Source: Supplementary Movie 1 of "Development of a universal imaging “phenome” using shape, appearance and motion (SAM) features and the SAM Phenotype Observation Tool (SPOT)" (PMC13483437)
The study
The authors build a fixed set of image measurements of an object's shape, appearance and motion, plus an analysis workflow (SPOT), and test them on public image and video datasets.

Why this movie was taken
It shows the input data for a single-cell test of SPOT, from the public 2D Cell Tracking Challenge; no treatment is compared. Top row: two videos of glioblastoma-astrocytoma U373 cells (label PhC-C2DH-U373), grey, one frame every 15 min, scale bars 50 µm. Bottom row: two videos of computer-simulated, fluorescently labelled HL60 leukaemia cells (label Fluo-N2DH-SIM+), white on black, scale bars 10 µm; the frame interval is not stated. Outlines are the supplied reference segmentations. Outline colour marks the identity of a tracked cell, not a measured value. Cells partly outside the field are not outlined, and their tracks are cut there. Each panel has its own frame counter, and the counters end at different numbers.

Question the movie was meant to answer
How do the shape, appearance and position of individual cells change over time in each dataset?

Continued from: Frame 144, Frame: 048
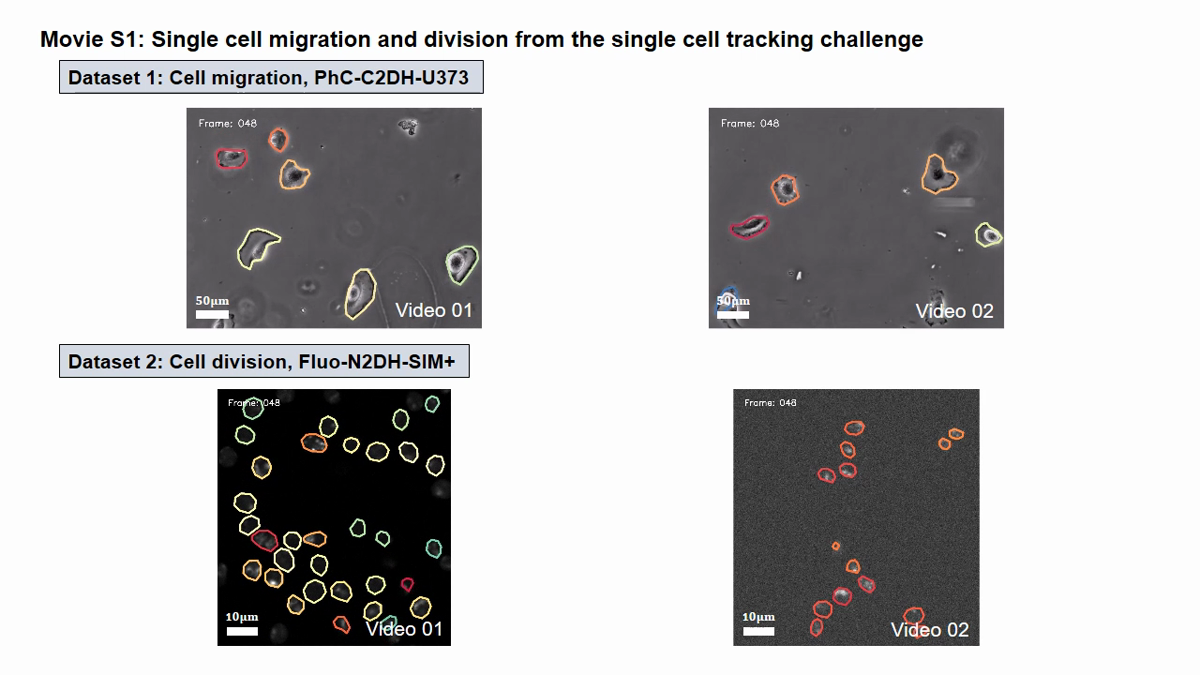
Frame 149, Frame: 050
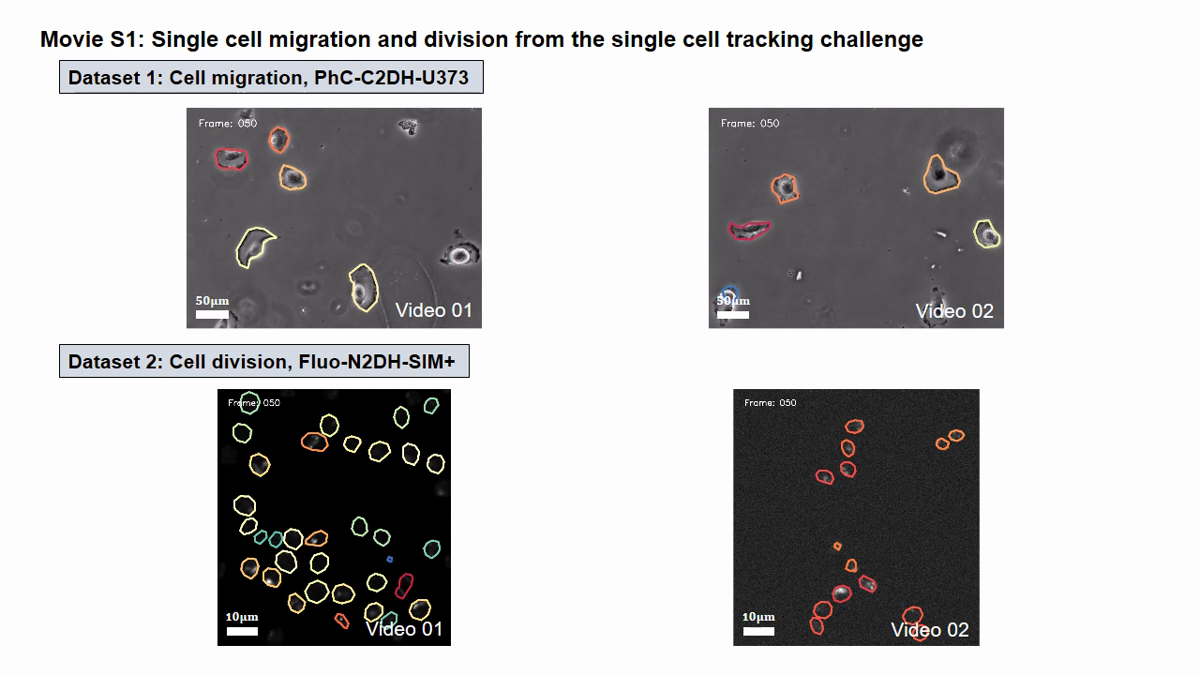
The far-right U373 cell in the first video completes the contraction begun at frame 44. Between 48 and 49 its lower end pulls up and the cell becomes a compact, phase-bright body with ragged dark processes, still so at 50. Such abrupt height gain suggests adhesion release under myosin tension; mitotic rounding remains possible, but no division is visible. Its outline probably ends because a process reaches the field edge. The central neighbour keeps shifting in the same direction as its rear release: its lower end draws in by roughly 12 µm while its upper end advances slightly. The cell above it loses its side protrusion and becomes oval. In the second video, the left crescent stretches thinner and more pointed.

In the crowded simulation, an elongated nucleus splits by 49 into two small, adjacent daughters, its first clear division since 36. A tiny nucleus appears at 49, probably a modelled focus change. A small neighbour has bright spots at 49 and is suddenly long and two-lobed at 50, so it is dividing rather than drifting into focus. A large nucleus near the top is also spotted. In the sparse video, one nucleus concentrates its signal as the background dims at 50, perhaps early condensation with display rescaling.

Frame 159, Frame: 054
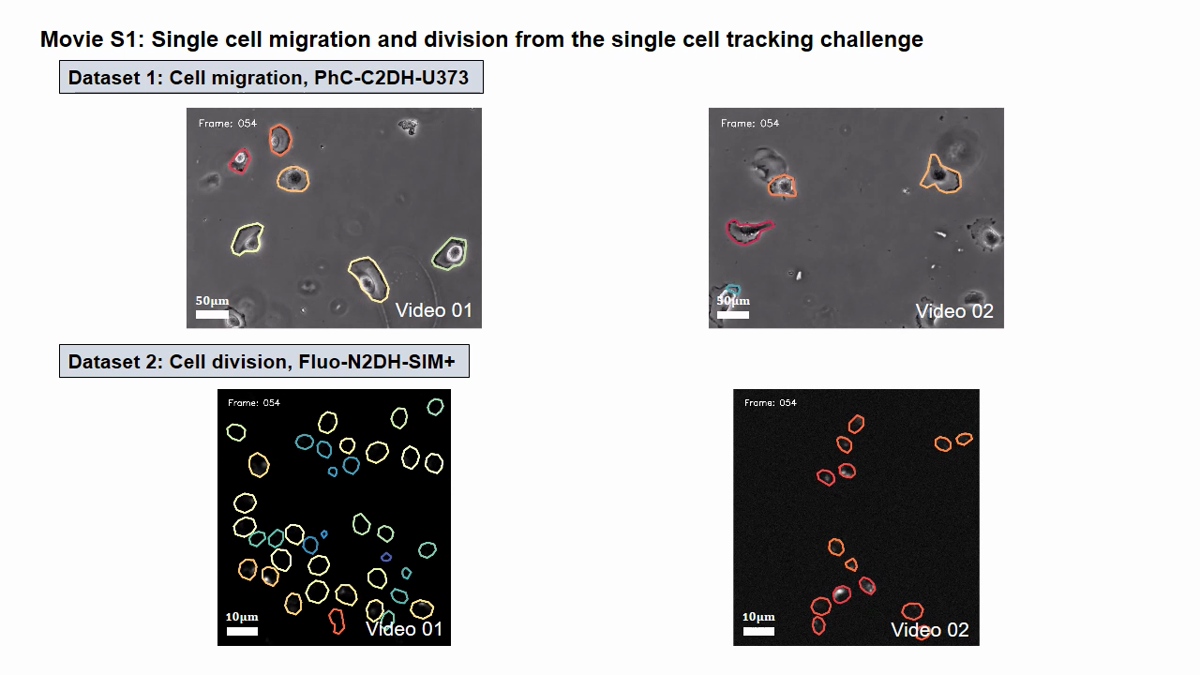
Adhesion loss is reversible again in the first U373 video. The far-right cell, tracked again from frame 51, swaps its ragged processes for a smoother polygonal margin around one bright central body. It does not divide, which weakens mitotic rounding. The top-left cell instead draws in between 51 and 53 to a small phase-bright ball, probably its second detachment under myosin tension. The hazy body that appears beside it at 53 has no visible link to it and is probably floating. The lower-left crescent retracts its tail while the central cell keeps advancing its upper end. In the second video, the upper-right wedge indents between two arms. The left crescent broadens, keeping a thin tail.

In the crowded simulation, three elongated nuclei split, at 52, 53 and 54. The last pair is very unequal, probably because of focal depth. A tiny nucleus that appears at 52 gives way to another unequal pair at 54, perhaps a division mostly out of focus. Another nucleus near the bottom edge elongates. The sparse video's tiny nucleus regains size by 52, and its brightest nucleus neither becomes spotted nor elongates, so condensation remains unproven.

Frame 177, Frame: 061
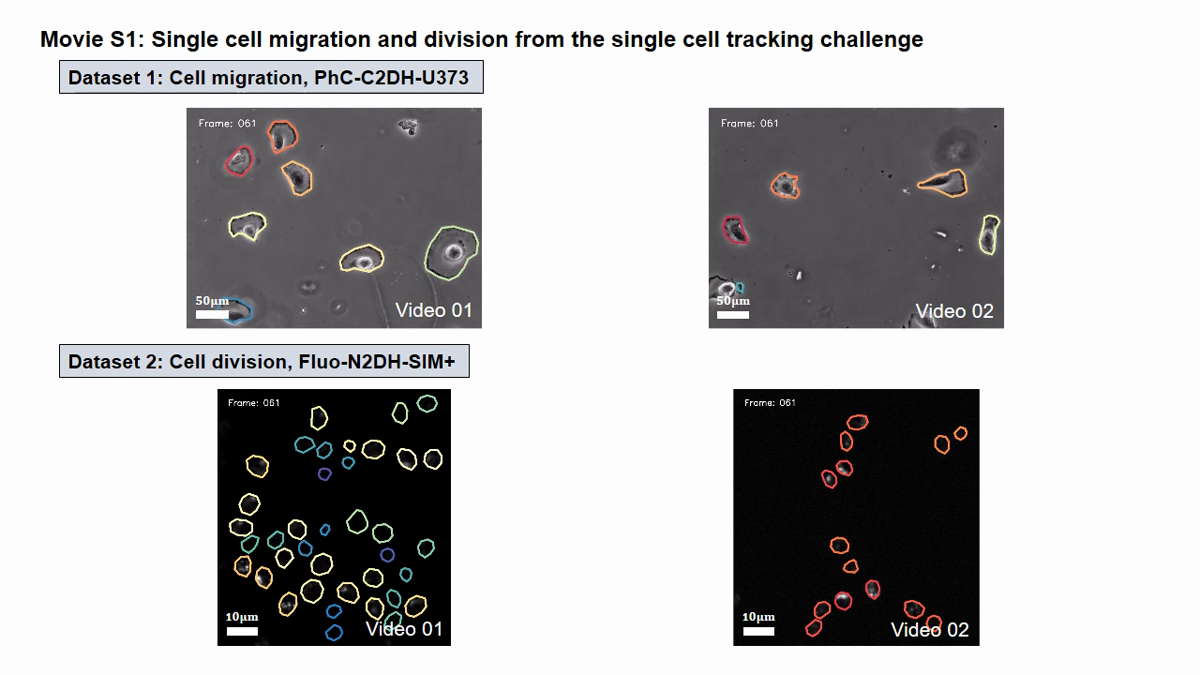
The far-right U373 cell in the first video now respreads fully, from about 50 to 80 µm across in 105 min, and flattens around a central nucleus. Actin-driven protrusion on several sides has probably rebuilt the adhesions, so its earlier contraction was reversible, not mitotic. Its central neighbour draws its trailing lower end out to a point by 58, loses that tail by 59 and turns sideways, ending roughly 30 µm further along its earlier path, so repeated rear release is producing net displacement. The top-left ball respreads again, and the lower-left cell broadens into a notched crescent.

In the second video, the upper-right wedge loses one arm and stretches the other into a thin tail by 59, probably because only one arm's adhesions held under tension. The left crescent loses its tail and shortens.

In the crowded simulation, the elongated nucleus near the bottom splits by 55. The sparse nuclei do not divide; one shrinks at 56–57 and recovers by 59, favouring focus or thresholding. The brightest stays round, further weakening the condensation reading.

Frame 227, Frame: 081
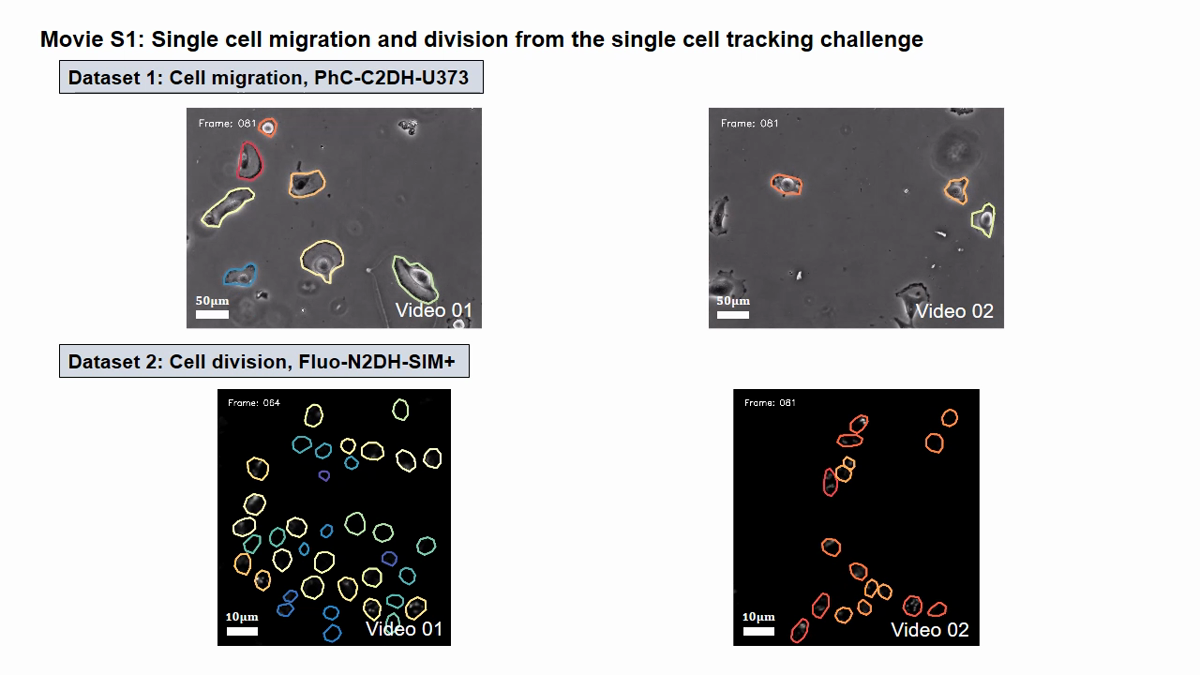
Polarised migration now gives clear net displacement in the first U373 video. Over 5 h the far-right cell extends a broad lamella toward its central neighbour by 71–74, leaving its nucleus near a pointed rear. It then narrows to an oblique spindle by 81, having moved about 70 µm, as expected if protrusion leads and myosin-driven contraction follows. The central neighbour ends roughly 60 µm away on a heading about 40° from the first cell's, changing shape repeatedly and finishing as a fan with a tail. The top-edge cell becomes a phase-bright ball by 74 and has not divided by 81, so mitosis and detachment both remain possible. In the second video, the upper-right cell loses its long tail by 72, probably as its adhesions released.

In the sparse simulation, the two bright lower nuclei each split by 74, and an upper one by 80. The brightest became spotted only at 68, then split five frames later, so its long earlier brightness was not yet condensation. One more crowded nucleus divides by 64, where that recording ends with several other nuclei spotted; its later stillness is not arrest.

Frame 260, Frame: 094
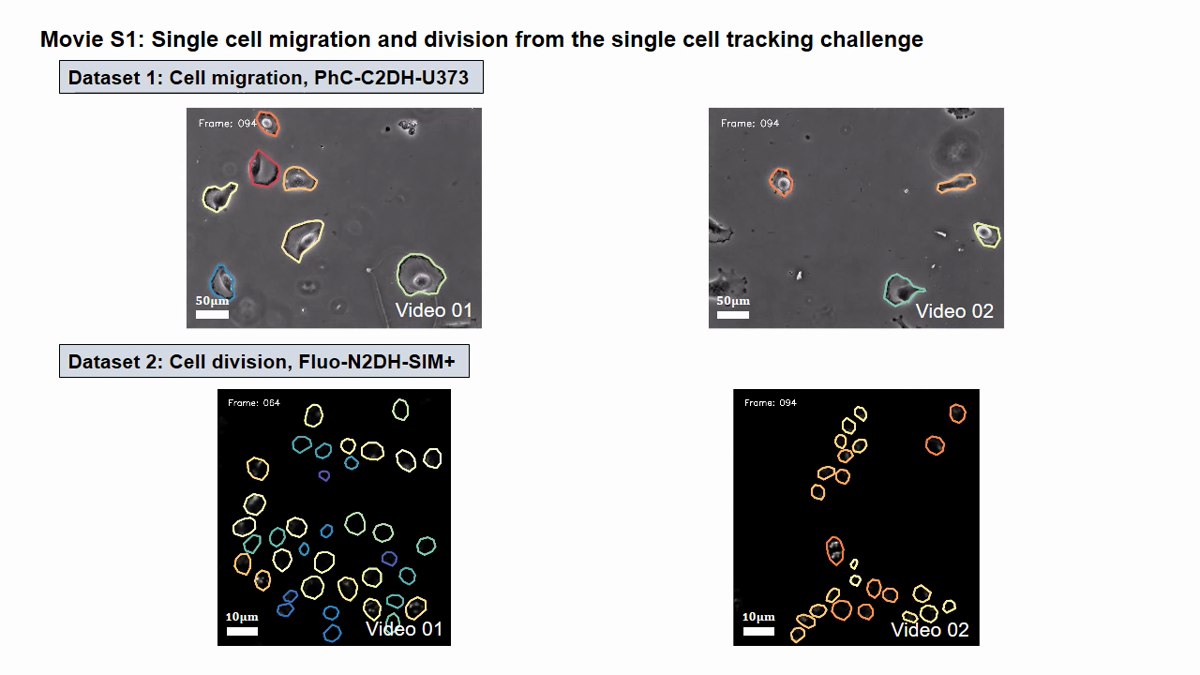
Reversible contraction again explains the rounded U373 cells. In the first video, the top-edge ball partly respreads between frames 83 and 89, from about 25 to 40 µm across, without dividing, which favours partial detachment over mitosis. The far-right spindle compacts into a phase-bright body by 85–87, then spreads to about 70 µm across by 94, so protrusion has probably rebuilt its adhesions. Its central neighbour loses its tail by 85 and forms a crescent with its nucleus near the concave rear, ending about 45 µm from its position at 81. The elongated cell at left retracts its lower tail between 89 and 94. In the second video, the upper-right cell stretches into a spindle, and a cell from the bottom edge moves fully into view with a broad lamella and tapered tail.

The sparse simulation divides in a wave, from 17 to 25 nuclei. Seven elongated or spotted nuclei split by about 87; each had been born at 24–29, so they lived 54–59 frames. Another, born at 39, gives two tiny daughters by 94, while its sister forms two bright, anaphase-like masses. Smaller, recently formed nuclei do not divide. Such uniform lifetimes suggest a programmed cycle.

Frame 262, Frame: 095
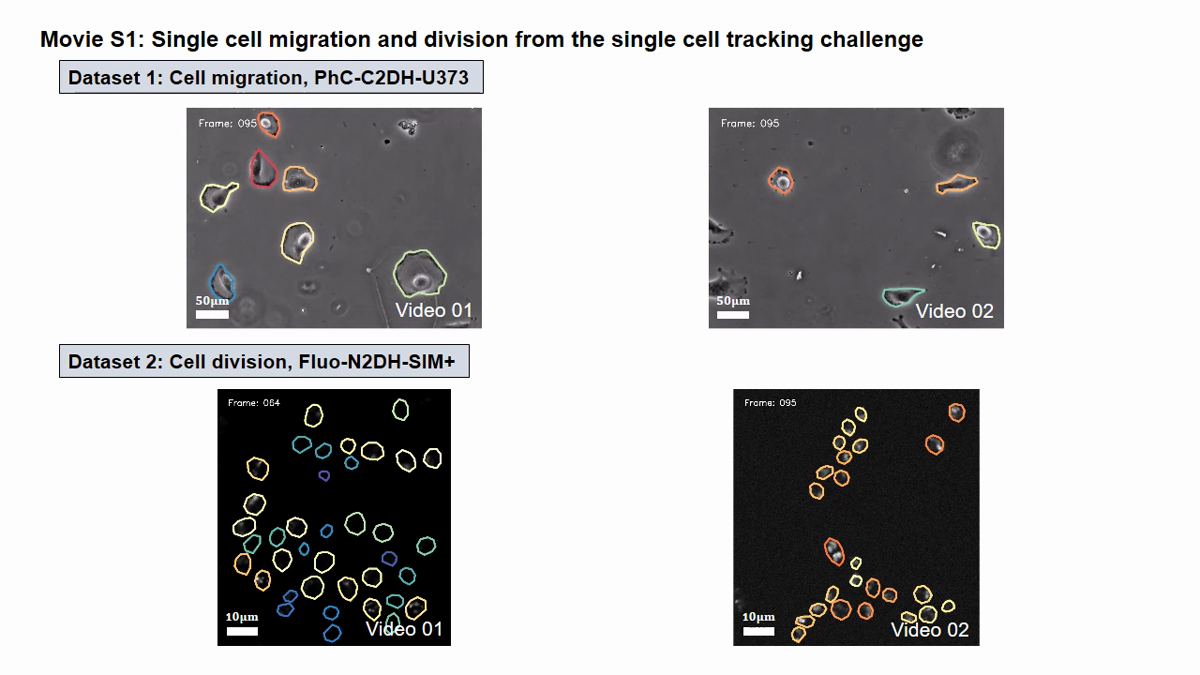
One side of a U373 cell fails abruptly while the rest holds. In the second video, the cell that recently came up from the bottom edge draws its upper margin in by roughly 20 µm within 15 min. Its lower margin and tail tip hardly move, leaving a narrow half-moon of nearly the same length. Adhesions under the upper lamella probably released under myosin tension while those at the other margins held; one interval cannot show whether the cell is reorienting. In the first video, the central cell pulls in its upper arm and becomes more compact, while the far-right cell widens slightly, continuing its respreading.

In the sparse simulation, the anaphase-like nucleus tilts, and its two masses become broader and less spotted but remain in one outline, so division is still incomplete. Other nuclei and background noise brighten together, consistent with display rescaling as that nucleus's peak signal falls.

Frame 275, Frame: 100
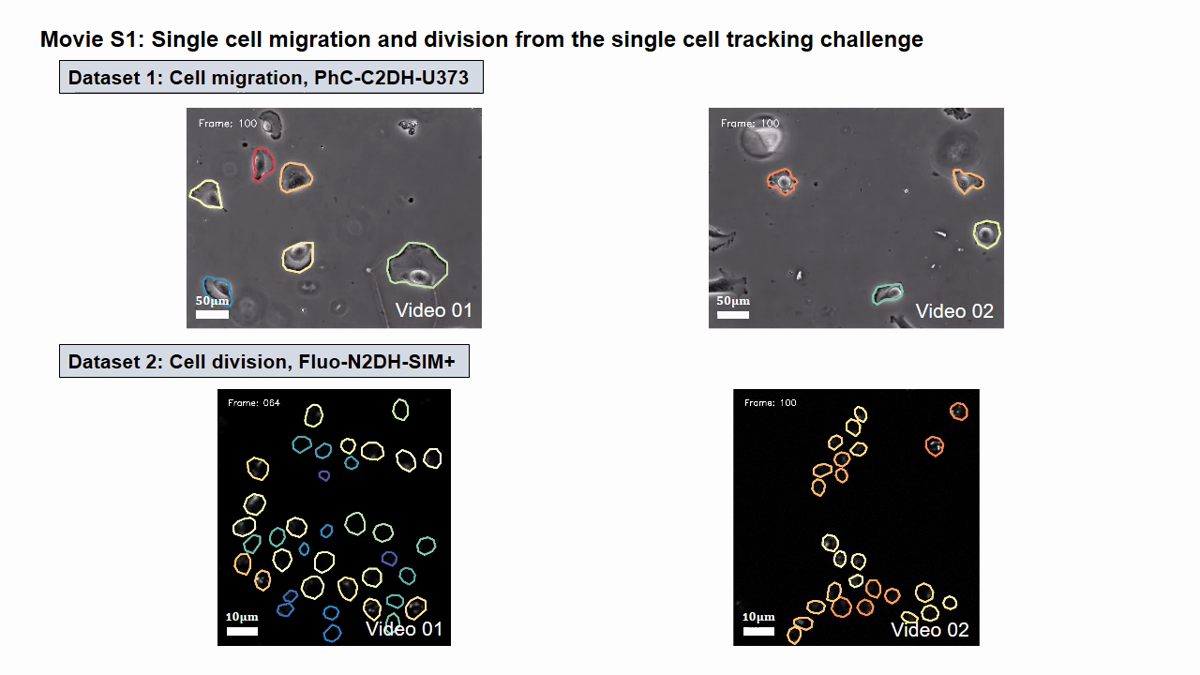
The sparse simulation finishes one division and prepares two more. The anaphase-like nucleus splits by frame 96 into two touching daughters, which stay adjacent. The two isolated upper-right nuclei, which have not divided recently, then become spotted, one by 98 and the other by 99, as the rest dim: probable condensation plus display rescaling.

Rear release recurs in the U373 cells. In the first video, the left cell keeps its narrow tail until 97 and loses it by 98, while its body shifts roughly 15–20 µm the opposite way, as expected when rear adhesions yield to myosin tension. The far-right cell repolarises into a fan about 90 µm wide, its convex margin advancing and its nucleus near the opposite, retracting margin.

In the second video, the half-moon's tail pulls in by 99 and the cell becomes short and phase-bright, so its one-sided failure led to general contraction. The upper-right spindle loses one end in the same interval. The large blurred body entering above is probably floating.

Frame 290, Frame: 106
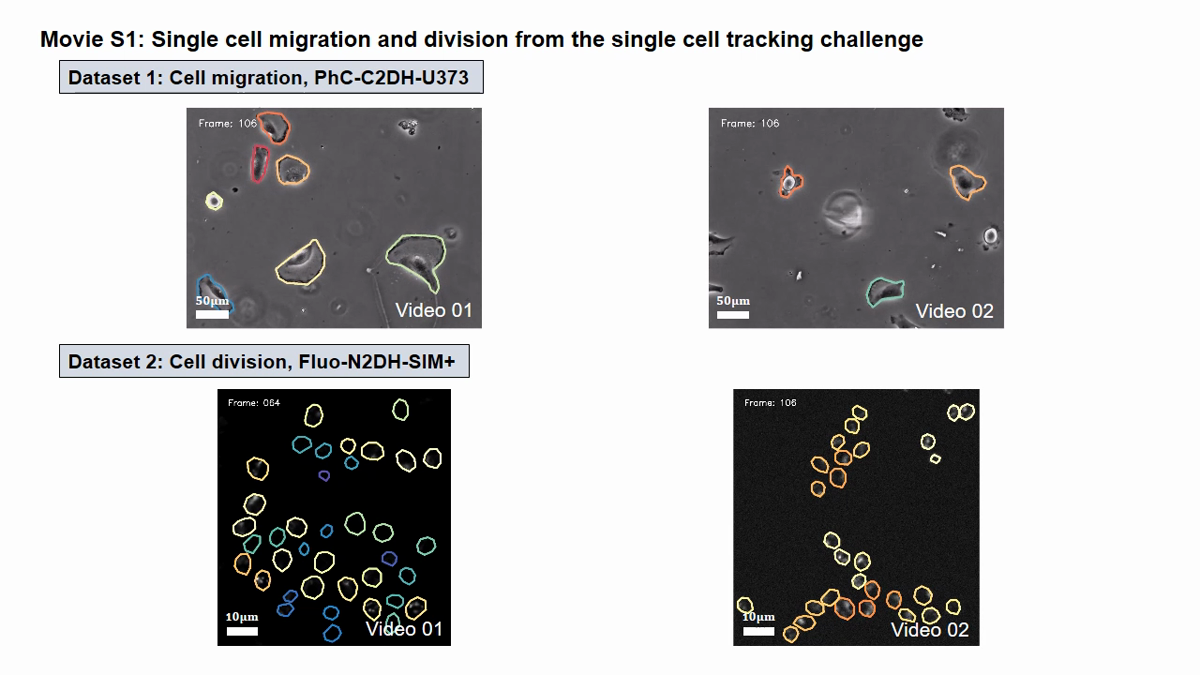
Condensation proves to be the prelude to division in the sparse simulation. One spotted upper-right nucleus elongates by frame 101–102 and splits into two similar, touching daughters by 103; the other elongates by 103 and becomes a very unequal pair by 104. Both mothers were born at 47, so they lived 56–57 frames, in line with the earlier wave. The tiny daughter probably reflects focal depth or thresholding, as in earlier unequal pairs.

The U373 cells contract and respread independently. In the first video, the left cell narrows by 102, keeps a short tail at 103–104 and is a small phase-bright ball by 106, so its rear release ended in general contraction or possibly mitotic rounding. The far-right fan draws in one rear corner by 102 but keeps the other as a lengthening tail, probably because adhesions there resist myosin tension. The central cell widens from about 50 to 75 µm.

In the second video, the contracted bottom cell flattens and respreads, so its collapse was reversible. The right-edge cell still has a ragged lamella at 102, draws most of it in by 104–106 and becomes phase-bright. The blurred body crosses roughly 175 µm, far outpacing adherent cells, which supports floating.

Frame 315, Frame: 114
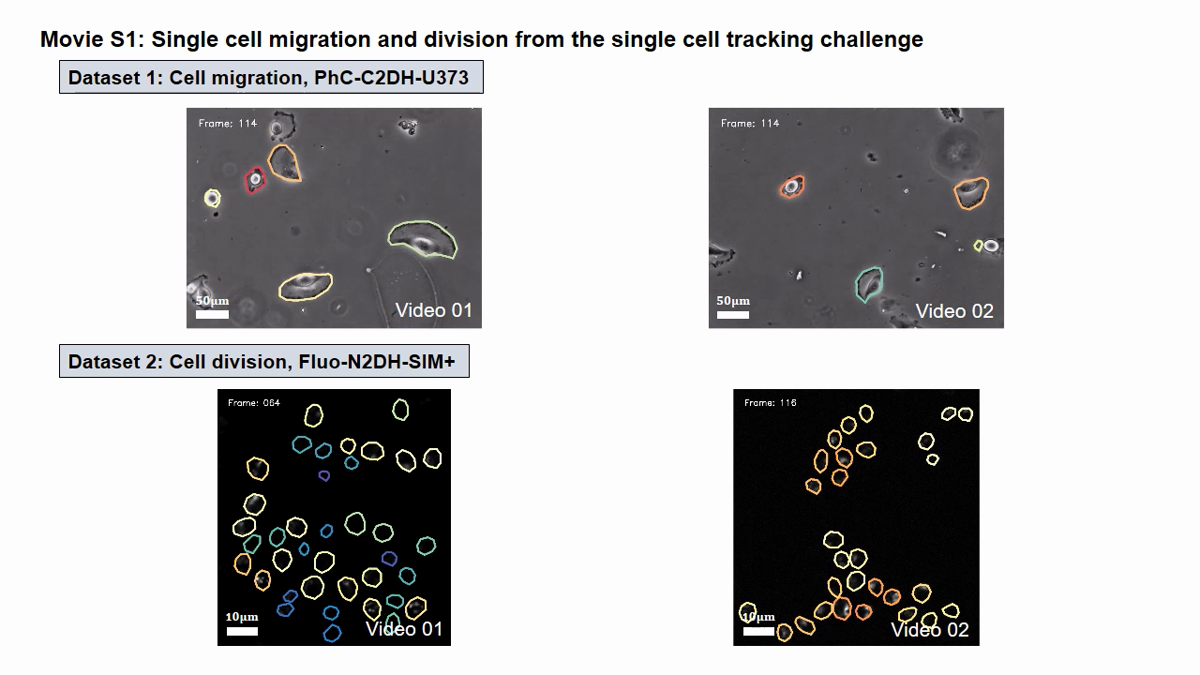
The U373 recordings reach their last frame, 114, with the far-right cell of the first video completing rear release. Its tail shortens from 109 to 111, is only a nub at 112 and is gone by 114, leaving a crescent about 105 µm wide with its nucleus near the concave rear. Adhesions at that corner probably yielded to myosin tension. Its central neighbour draws in its upper corner by 109 and becomes a half-moon, its nucleus near the flattened upper margin and a lamella leading below; it shifts about 30 µm that way. The elongated cell near the top collapses into a phase-bright body by 111. The left ball stays round for two hours without dividing, favouring detachment, though the recording ends before its fate is clear.

In the second video, the small outline beside the rounded right-edge cell at 113–114 encloses part of the thin lamella that cell had already spread there from 108–112, so it is not a separate body.

The sparse simulation holds 29 nuclei throughout, with no division. Several recent daughters enlarge, as expected of modelled growth or focus change. Background dims at 116 while one lower nucleus stays bright, perhaps early condensation.

